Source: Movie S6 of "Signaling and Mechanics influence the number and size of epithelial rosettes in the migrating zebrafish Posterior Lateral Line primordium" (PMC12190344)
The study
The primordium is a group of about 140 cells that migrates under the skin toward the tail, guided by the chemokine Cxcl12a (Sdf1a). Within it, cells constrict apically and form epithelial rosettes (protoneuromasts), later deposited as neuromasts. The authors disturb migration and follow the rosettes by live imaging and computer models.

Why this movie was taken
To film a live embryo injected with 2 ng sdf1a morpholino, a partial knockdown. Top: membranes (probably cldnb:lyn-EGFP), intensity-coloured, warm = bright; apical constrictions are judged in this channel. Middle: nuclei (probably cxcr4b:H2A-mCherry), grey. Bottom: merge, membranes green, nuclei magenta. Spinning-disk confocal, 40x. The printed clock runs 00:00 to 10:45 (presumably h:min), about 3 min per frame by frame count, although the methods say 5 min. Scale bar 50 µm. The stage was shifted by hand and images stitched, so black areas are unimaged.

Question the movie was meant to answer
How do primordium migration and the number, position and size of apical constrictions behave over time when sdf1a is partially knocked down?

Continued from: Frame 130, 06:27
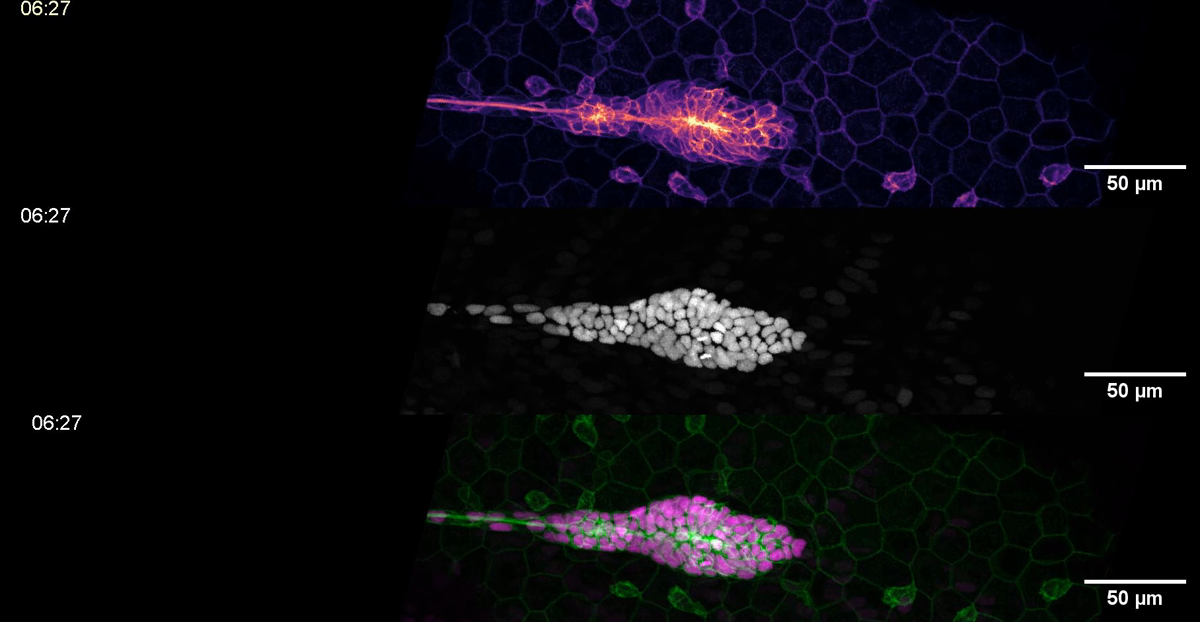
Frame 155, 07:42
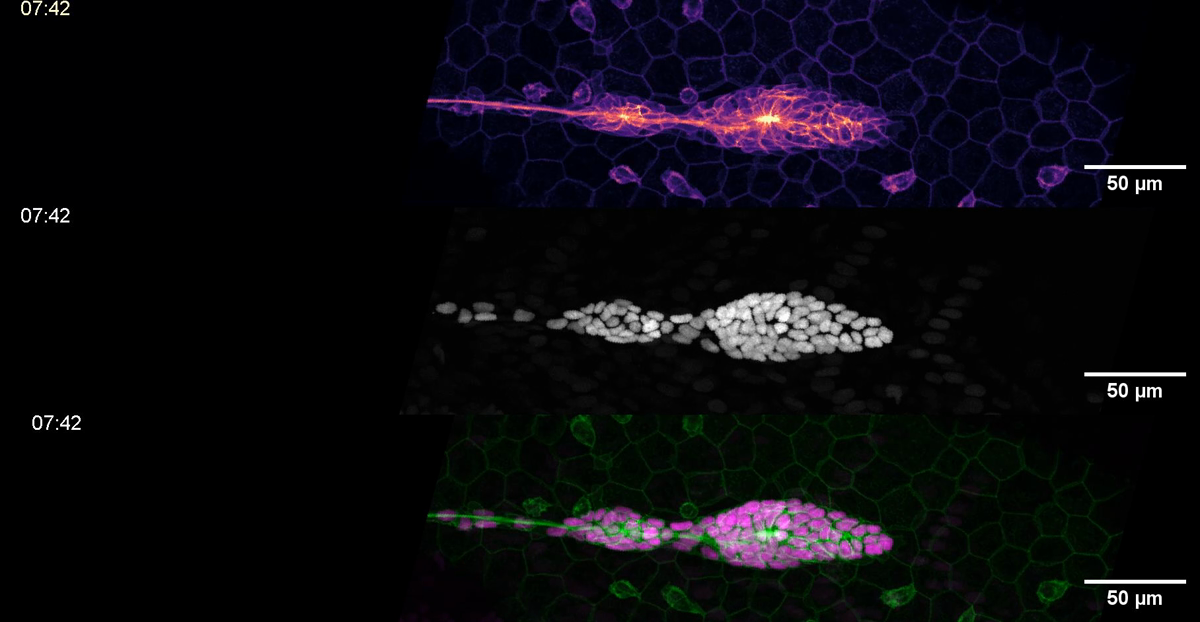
The rear rosette is now separating from the primordium as a protoneuromast, so deposition is under way. It slows sharply, covering about 8 µm in the first 25 minutes but only ~6 µm in the next 50, while the main group keeps crawling fairly steadily: its tip gains ~43 µm (~35 µm/h). The gap to the main apical focus widens to ~70 µm, and the tissue between thins to a neck a few nuclei wide. The rear rosette keeps its constriction, and the neck cells probably become interneuromast cells.

In the main group, the crowded middle and front apices condense from a streak into one compact, star-like focus, with elongated nuclei arranged radially around it. This favours fusion into one larger rosette, although loss of one apex is not excluded. Cells divide beside it around 06:51–07:18, yet the focus is sharp by 07:42.

Weaker membrane brightening ~40 µm farther forward could be a new constriction starting.

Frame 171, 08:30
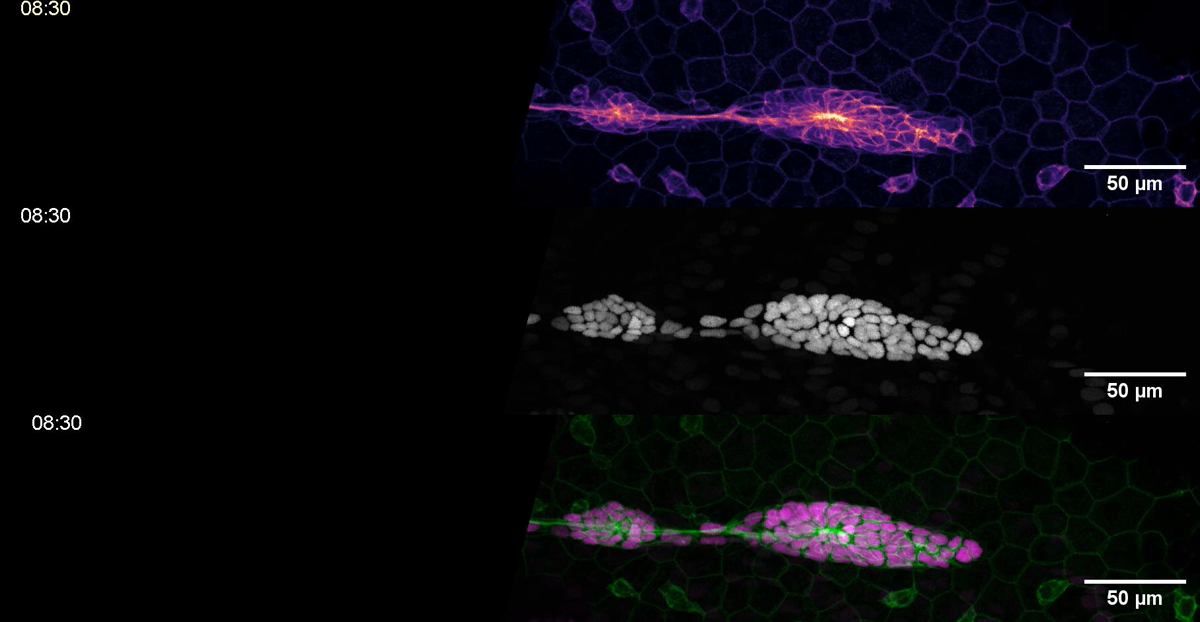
The primordium has now deposited its rear rosette: that protoneuromast has stopped on the skin while the main group moves on. Its apical constriction makes no net advance, even settling about 3 µm backward, perhaps as tension from the departing tissue relaxes, and its nuclei gather into a rounder cluster. The gap to the main constriction widens from ~70 to ~105 µm. The neck thins to a few strung-out nuclei along a fine membrane strand, so contact persists, probably through future interneuromast cells.

The group speeds up: its tip gains ~44 µm fairly steadily (~55 µm/h), and the main constriction ~31 µm. Shedding the trailing mass or meeting better guidance could each explain this, but neither is reported here. The leading region lengthens into a taper veering to one side.

The main constriction stays strong but lengthens from a star into a short streak, with two weakly separated peaks ~6 µm apart by 08:30, so complete fusion remains unproven. Compact bright nuclei travel beside it, perhaps recent daughters or dying cells. Membrane brightening ~45 µm ahead persists without consolidating, so a replacement rosette is not established.

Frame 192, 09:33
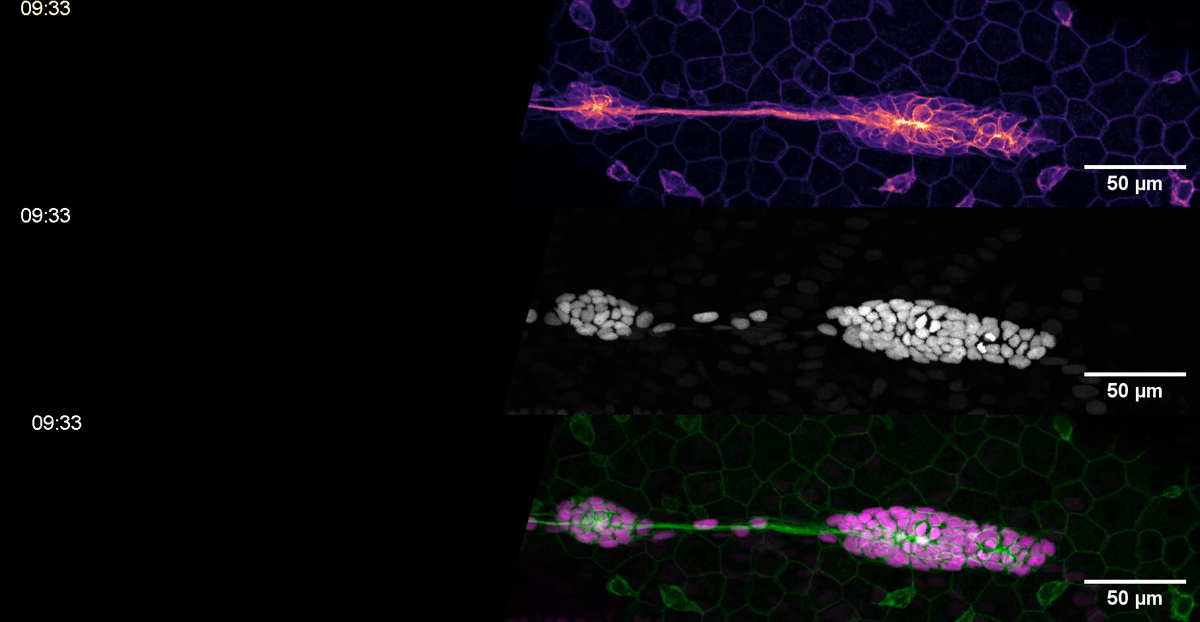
The primordium is replacing the rosette it deposited: leading-region cells have built a new apical constriction ~45 µm ahead of the main one. Their diffuse membrane network becomes star-like between about 09:00 and 09:15 and persists as a distinct focus, so the brightening first suspected at 07:42 was probably its start. Fgf-driven renewal therefore appears to continue despite reduced Cxcl12a, with wide spacing this time.

The 55 µm/h burst does not last. The tip gains ~37 µm overall, quickly at first and barely at all in the final 10 minutes, while the main constriction gains ~40 µm, so followers catch up and the taper fills out.

The main apex stays stretched along the migration axis, ~8–10 µm between its bright ends, and the link between them begins to thin by 09:24–09:33. A cell rounded against it reaches metaphase by 09:24 and separates its chromosomes by 09:33, which may help part the two ends. A cell beside the new front constriction divides at the same time, roughly across the migration axis, and that focus persists.

The deposited protoneuromast rounds up and slips ~10 µm backward relative to the skin, widening the gap to ~155 µm, probably because it is no longer being towed. Sparse nuclei and a continuous membrane strand still bridge the gap.

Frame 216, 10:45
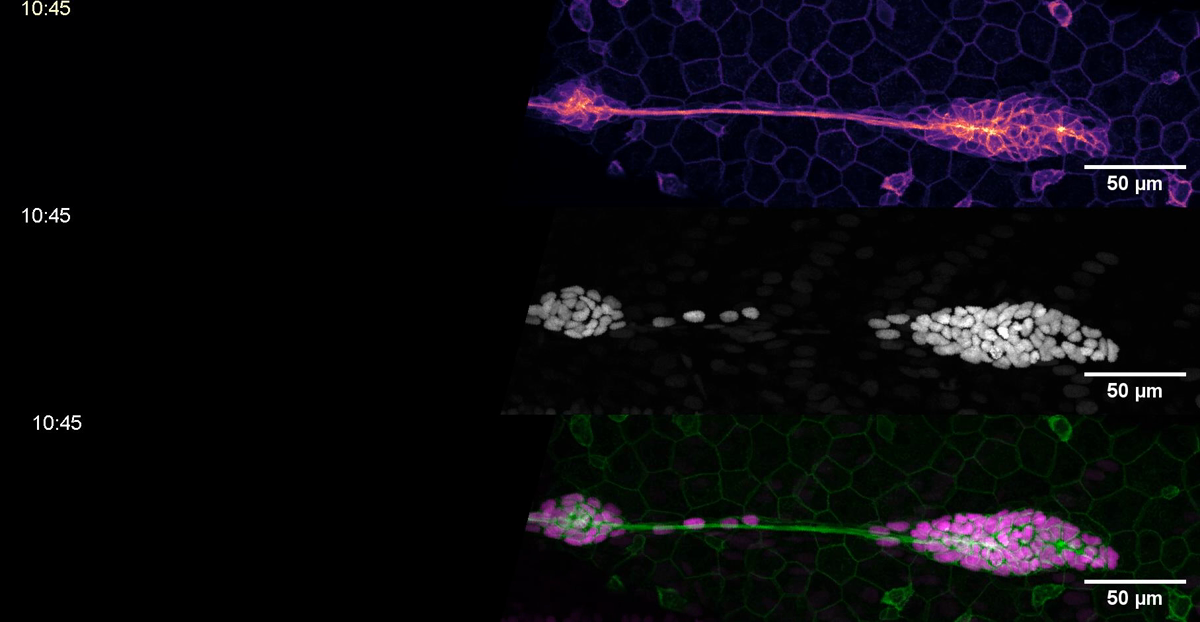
The main constriction comes apart into two apical foci, which weakens the case that its earlier merging was complete. By 09:48 its streak shows two bright centres ~12 µm apart with a clearly dimmer gap, and these persist to about 10:40 through several nearby divisions, fading and drawing slightly closer at the end. Two rosettes may have been pressed together and then eased apart; splitting of one fused rosette is also possible.

The primordium meanwhile stalls and sets off again as one tissue. Its tip gains only ~4 µm by 10:09 while followers push forward and blunt the front, then ~28 µm (~45 µm/h) as the leaders draw into an off-axis taper. A leader condenses its chromosomes by 09:57 and separates them by 10:09, around the restart. The slowdown began before that, so division may have prolonged it but probably did not cause it; patchy Cxcl12a guidance is another possibility. The newest front constriction advances ~32 µm and persists, ~35–45 µm ahead of the pair.

The deposited protoneuromast keeps its constriction and slips ~7 µm further back. Several strand nuclei shift back with it, consistent with tension in the still-continuous strand, which now spans ~200 µm. Here, partial knockdown allowed migration, rosette renewal and one deposition; the control-morpholino embryo deposited two over the same clock, but one embryo of each cannot establish a deficit.

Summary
The primordium migrates as one epithelial tissue. Cxcl12a is known to guide its cells, while Fgf signalling drives apical constriction into rosettes. Here it advanced about 410 µm in 10.75 h (roughly 38 µm/h), unevenly. It carried two rosettes at 00:00 and added a third from about 01:50, distinct by 02:10 and retained apart from a brief dimming near 03:00. From 04:09 to 05:24 the leaders slowed to ~22 µm/h while followers kept coming, blunting the front and crowding the middle and front rosettes. Leaders re-formed a point by 06:21, and by about 07:10 the two crowded apices had become one. The rear rosette lagged from about 07:00 and had stopped on the skin by 08:30, keeping its constriction. The group sped up to ~55 µm/h, built a new front constriction by 09:00–09:15, stalled until about 10:09 and restarted. The combined apex stretched from about 08:30 and by 09:48 had come apart into two foci ~12 µm apart. Single-file cells, probably future interneuromast cells, and a continuous membrane strand still linked neuromast and primordium at 10:45. Many cells divided along the way; rosettes persisted.

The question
Partly answered. Migration continued but was irregular (slow 04:09–05:24, fast 07:42–08:30, near stall 09:33–10:09). Small jumps of every rosette at 04:09 and 05:27 probably hide a few uncounted minutes. Constrictions went from two (00:00) to three (02:10–06:21), then two as two apices merged (about 07:10–07:57), one in the group after deposition (08:30), two with the renewed front one, and three once the main apex came apart (09:48 onward). Spacing followed tissue shape: ~25 µm, squeezed to ~10 µm and then to one apex, later back to ~12 µm, with the new front rosette ~45 µm ahead. Size is answered least: the combined apex was strong and elongated, but bright signal saturates. The control-morpholino movie is a different embryo, which supports this movie's identity. Its tip covered ~430 µm on the same clock, also with slow and fast spells (roughly 20–60 µm/h). It deposited two neuromasts, and its bright front zone resolved into foci that moved apart. Uneven speed alone therefore cannot be assigned to the knockdown; fewer depositions and the apical merging could be, but one embryo of each cannot show it.

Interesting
1. Two rosettes were pressed into one apex when followers crowded a slow front (05:24–07:10), then separated again (by 09:48). Migration might thus set rosette number by keeping apices apart, and merging may be reversible. Moderate confidence; overlap in projection, or splitting of a truly fused rosette, remains possible. Track apical junctions in 3D with a ZO-1 reporter and mosaic labels, and block the leaders locally to see whether crowding alone causes merging.

2. The deposited protoneuromast moved backward, ~20 µm in total after 07:42, and some strand nuclei moved back too (by 10:45). The shift remained after correcting for the skin beside it, and the two control neuromasts did not slip back. The strand or older trailing cells may pull it back once towing ends. Moderate confidence in the movement, low in its cause; active crawling could contribute. Cut the strand by laser on either side and measure recoil against skin landmarks.

3. Leaders divided around slow phases (03:33–03:48, 05:36–05:45, 09:57–10:09). Mitotic rounding might briefly reduce traction, but the last slowdown began before division. Low confidence. Compare tip speed around many leader divisions in control and knockdown embryos, and block mitosis acutely.

